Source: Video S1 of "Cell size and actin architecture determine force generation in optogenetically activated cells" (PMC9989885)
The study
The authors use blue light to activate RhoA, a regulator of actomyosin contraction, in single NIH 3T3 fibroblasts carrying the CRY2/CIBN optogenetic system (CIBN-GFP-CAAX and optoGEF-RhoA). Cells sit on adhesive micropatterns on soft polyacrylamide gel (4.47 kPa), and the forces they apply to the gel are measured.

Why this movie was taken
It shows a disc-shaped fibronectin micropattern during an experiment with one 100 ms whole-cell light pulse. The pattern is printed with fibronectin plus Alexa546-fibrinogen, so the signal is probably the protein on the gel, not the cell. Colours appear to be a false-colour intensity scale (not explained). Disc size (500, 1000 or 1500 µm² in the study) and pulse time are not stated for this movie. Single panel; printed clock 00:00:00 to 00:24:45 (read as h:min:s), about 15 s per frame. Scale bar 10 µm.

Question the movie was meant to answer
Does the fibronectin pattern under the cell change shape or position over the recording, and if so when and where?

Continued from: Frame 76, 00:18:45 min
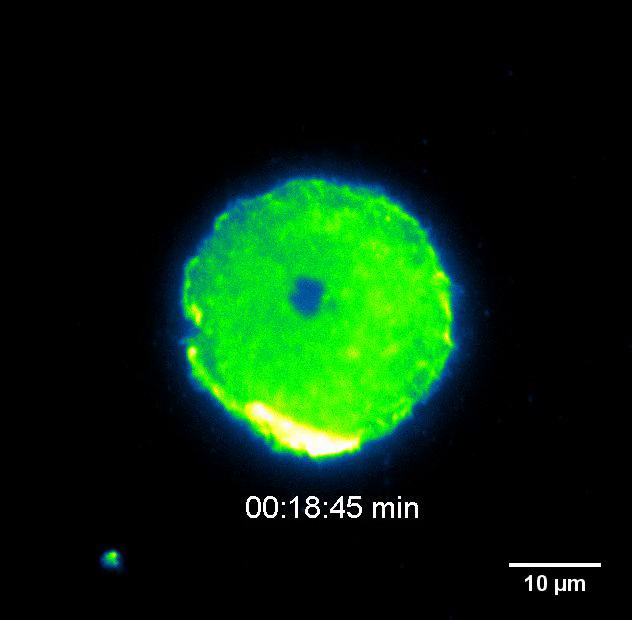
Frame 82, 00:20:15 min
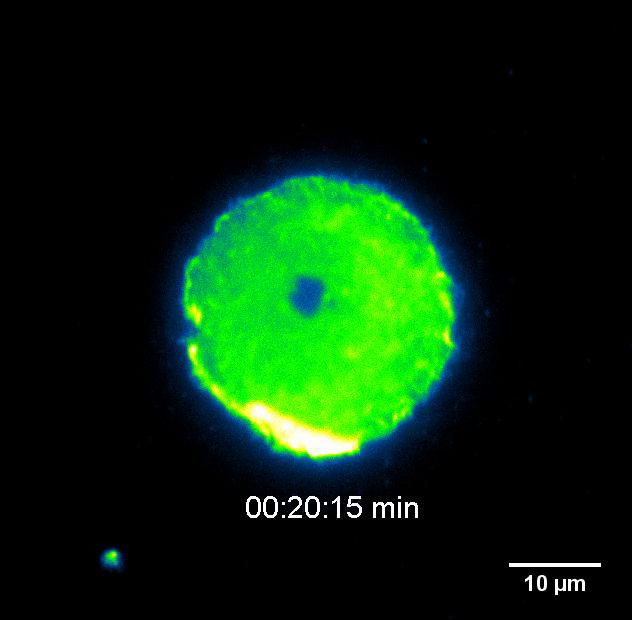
The fibroblast continues to release load at the margin facing the dense deposit, about ten minutes after the pulse. This margin moves outward by about 0.3 µm and its shoulder by 0.2 µm, in small, steady increments, while the protein-poor spot, both flanks and the outside specks stay within about 0.1 µm and the deposit shifts outward by 0.1 to 0.2 µm. The gel as a whole has therefore not drifted.

This steady creep fits myosin tension fading and the gel recoiling better than an adhesion giving way in steps. The middle of the margin now sits about 0.25 µm past its position at 10:00, which suggests that local tension has dropped slightly below that baseline, although summed measurement errors could account for part of it. The shoulder is still about 0.3 µm short. The length along the deposit axis is back to its value before the pulse. The coat stays continuous, consistent with gel recoil rather than matrix tearing.

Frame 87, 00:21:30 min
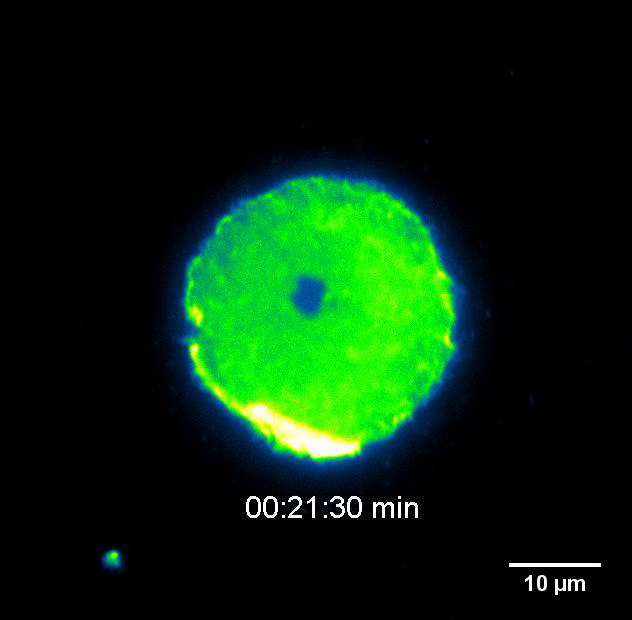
The fibroblast and the gel appear close to balance about eleven minutes after the pulse, with only the slowest part of the rim still recovering. The island, its protein-poor spot and the specks outside it shift together by about 0.1 µm, which is stage or gel drift rather than traction. Once that is allowed for, the middle of the margin facing the dense deposit keeps its place, and the deposit and both sides of the notch stay within about 0.15 µm. The shoulder toward the flank opposite the notch eases outward by another 0.2 µm and is now almost back where it was at 10:00.

No margin re-tightens, which fits adhesions settling at a lower, stable load. It does not show whether myosin tension is back to its exact baseline, since any steady pull would also look still. In other work, cells return to their original strain energy once RhoA activation ends [PMC5477492]. The label dims slightly over the flank opposite the notch without any change in shape, so fading or focus remains likelier than matrix loss.

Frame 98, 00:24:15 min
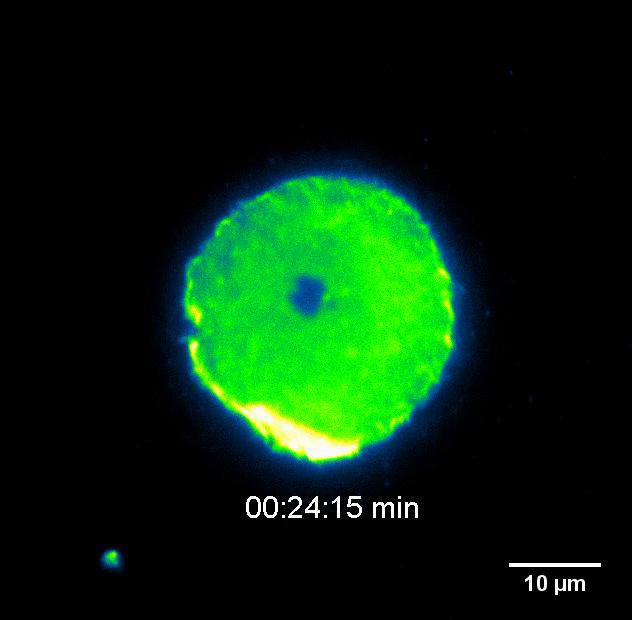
The fibroblast and the gel stay close to balance about fourteen minutes after the pulse, with slow, local adjustment at the shoulder, beside the notch and at the dense deposit. The shoulder between the margin facing the deposit and the flank opposite the notch creeps outward by about 0.3 µm over nearly three minutes, and the deposit's outer edge sits 0.2 to 0.3 µm further out. The protein-rich rim just below the notch slides toward the notch by about 0.3 µm, slightly narrowing it. The protein-poor spot, the notched flank and outside specks stay within about 0.1 µm, and the middle of the margin facing the deposit barely moves, so nothing re-tightens.

Movement so slow and so late fits a last bit of elastic recoil at the part of the rim that contracted most, or ordinary adhesion and stress-fibre remodelling. A loosely bound protein edge could also slide beside the notch. The coat remains one continuous island with the same landmarks, so any contraction after the pulse has left no large, lasting displacement or tear. The slight label dimming, without shrinkage, still looks optical or due to bleaching.

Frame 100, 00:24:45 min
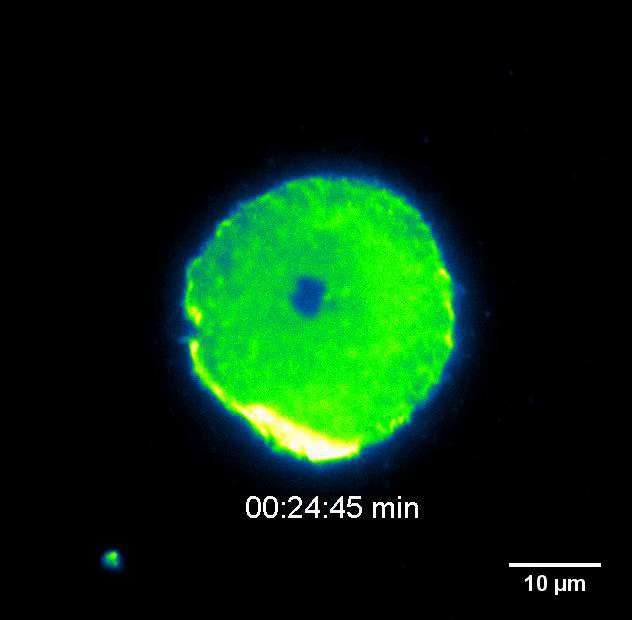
The fibroblast and the gel end the recording in balance about fourteen and a half minutes after the pulse, as the matrix island shows no measurable deformation over these last 30 seconds. The margins, the protein-poor spot, the dense deposit and the outside specks all hold to within about 0.1 µm. The rim below the notch neither slides further nor springs back, so its late shift has settled, whether by adhesion remodelling or a loose protein edge moving. Slight dimming without shrinkage again gives no sign of matrix loss.

Across the movie, the fibronectin island contracts abruptly at "Light on", tightens further for about two minutes to roughly 6% shorter along the deposit axis and 10% along the oblique axis, then recovers gradually over some ten minutes. Its mean radius ends within 0.1 µm of its value before the pulse, although the flank opposite the notch stays about 0.2 to 0.4 µm further in. That time course fits transient RhoA-driven contraction borne elastically by the gel, with the coat still attached. A focus jump could explain some brightening but not the continued creep and return of the rim. Without the cell, force maps or an unstimulated control in view, the cause remains an inference.

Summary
A fibroblast grips printed fibronectin through integrin adhesions, and actomyosin pulls those adhesions against an elastic gel. Light-recruited optoGEF-RhoA should raise that pull through ROCK and myosin. Here the cell is unseen, so the labelled island acts as a strain gauge. Before the pulse the island was not quite still: its mean radius grew by about 0.3 µm in ten minutes, and it lengthened by about 0.8 µm along the axis through the dense deposit. At "Light on" (10:15) it contracted abruptly, by about 0.5 µm in mean radius, and kept tightening more slowly to a peak near 12:30 (0.67 µm, or roughly 8% of area). It was half recovered near 15:45 and close to its pre-pulse mean radius by about 21:00, with no sudden steps on the way. The coat stayed continuous. Transient RhoA-driven contraction, borne elastically by the gel, is the likeliest reading: in other work the recruited GEF reaches the membrane within 10 s and leaves over about 5 min [PMC5309899], and cell strain energy returns to baseline once activation ends [PMC5477492]. Brightening at the pulse is mainly optical, since specks outside the island brightened too, but those specks stayed sharp and nearly fixed while the rim moved by more than 1 µm.

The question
Yes, the pattern changes shape, but it does not travel. Between 10:00 and 10:15 the margin facing the deposit moves inward by about 0.9 µm, its shoulder toward the flank opposite the notch by 1.4 µm, the deposit by 0.5 to 0.9 µm and the notched flank by about 0.5 µm. By 12:30 the island is about 1.9 µm (6%) shorter along the deposit axis and 3.0 µm (10%) shorter along the oblique axis from the deposit's inner corner to that shoulder, but only about 0.7 µm narrower between the flanks. At 17:45 it is still 0.4 and 1.0 µm short along those axes. The deposit axis regains its pre-pulse length by about 20:15 and the oblique axis by about 24:00. The protein-poor spot and outside specks drift by only a few tenths of a micrometre. The movie answers the question clearly for shape and position, but only partly for cause, because it shows neither the cell nor its forces and has no unstimulated control.

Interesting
1. The island expands before the pulse, and ends with about the same mean radius as just before it but a different shape: 0.5 µm longer along the deposit axis, with the flank opposite the notch 0.2 to 0.4 µm further in. The cell may have been contracted at the start, perhaps by stray blue light, and may have redistributed its adhesions after the pulse. Moderate confidence in the movement, low in its cause. Test with dark-kept cells, cells lacking optoGEF, and a final trypsin step to reveal the unloaded shape.

2. Shortening is mostly along one oblique axis, although the island is round and the study's pulse covers the whole cell. Aligned stress fibres may channel the force, as the parallel bundles in this study's actin movie of another disc cell suggest, or the deposit may anchor stronger adhesions. High confidence in the asymmetry, low in its cause. Test by imaging actin and paxillin with traction maps on evenly coated discs.

3. The protein-poor spot shrinks from about 11 to 9 µm² at the pulse and to 8 µm² at 12:30, then regains its size by 18:45, following the rim. Matrix near the cell centre is probably compacted with the rest; blur is less likely because the spot's contrast with its surroundings holds. Moderate confidence. Test with z-stacks, embedded beads and myosin inhibition.

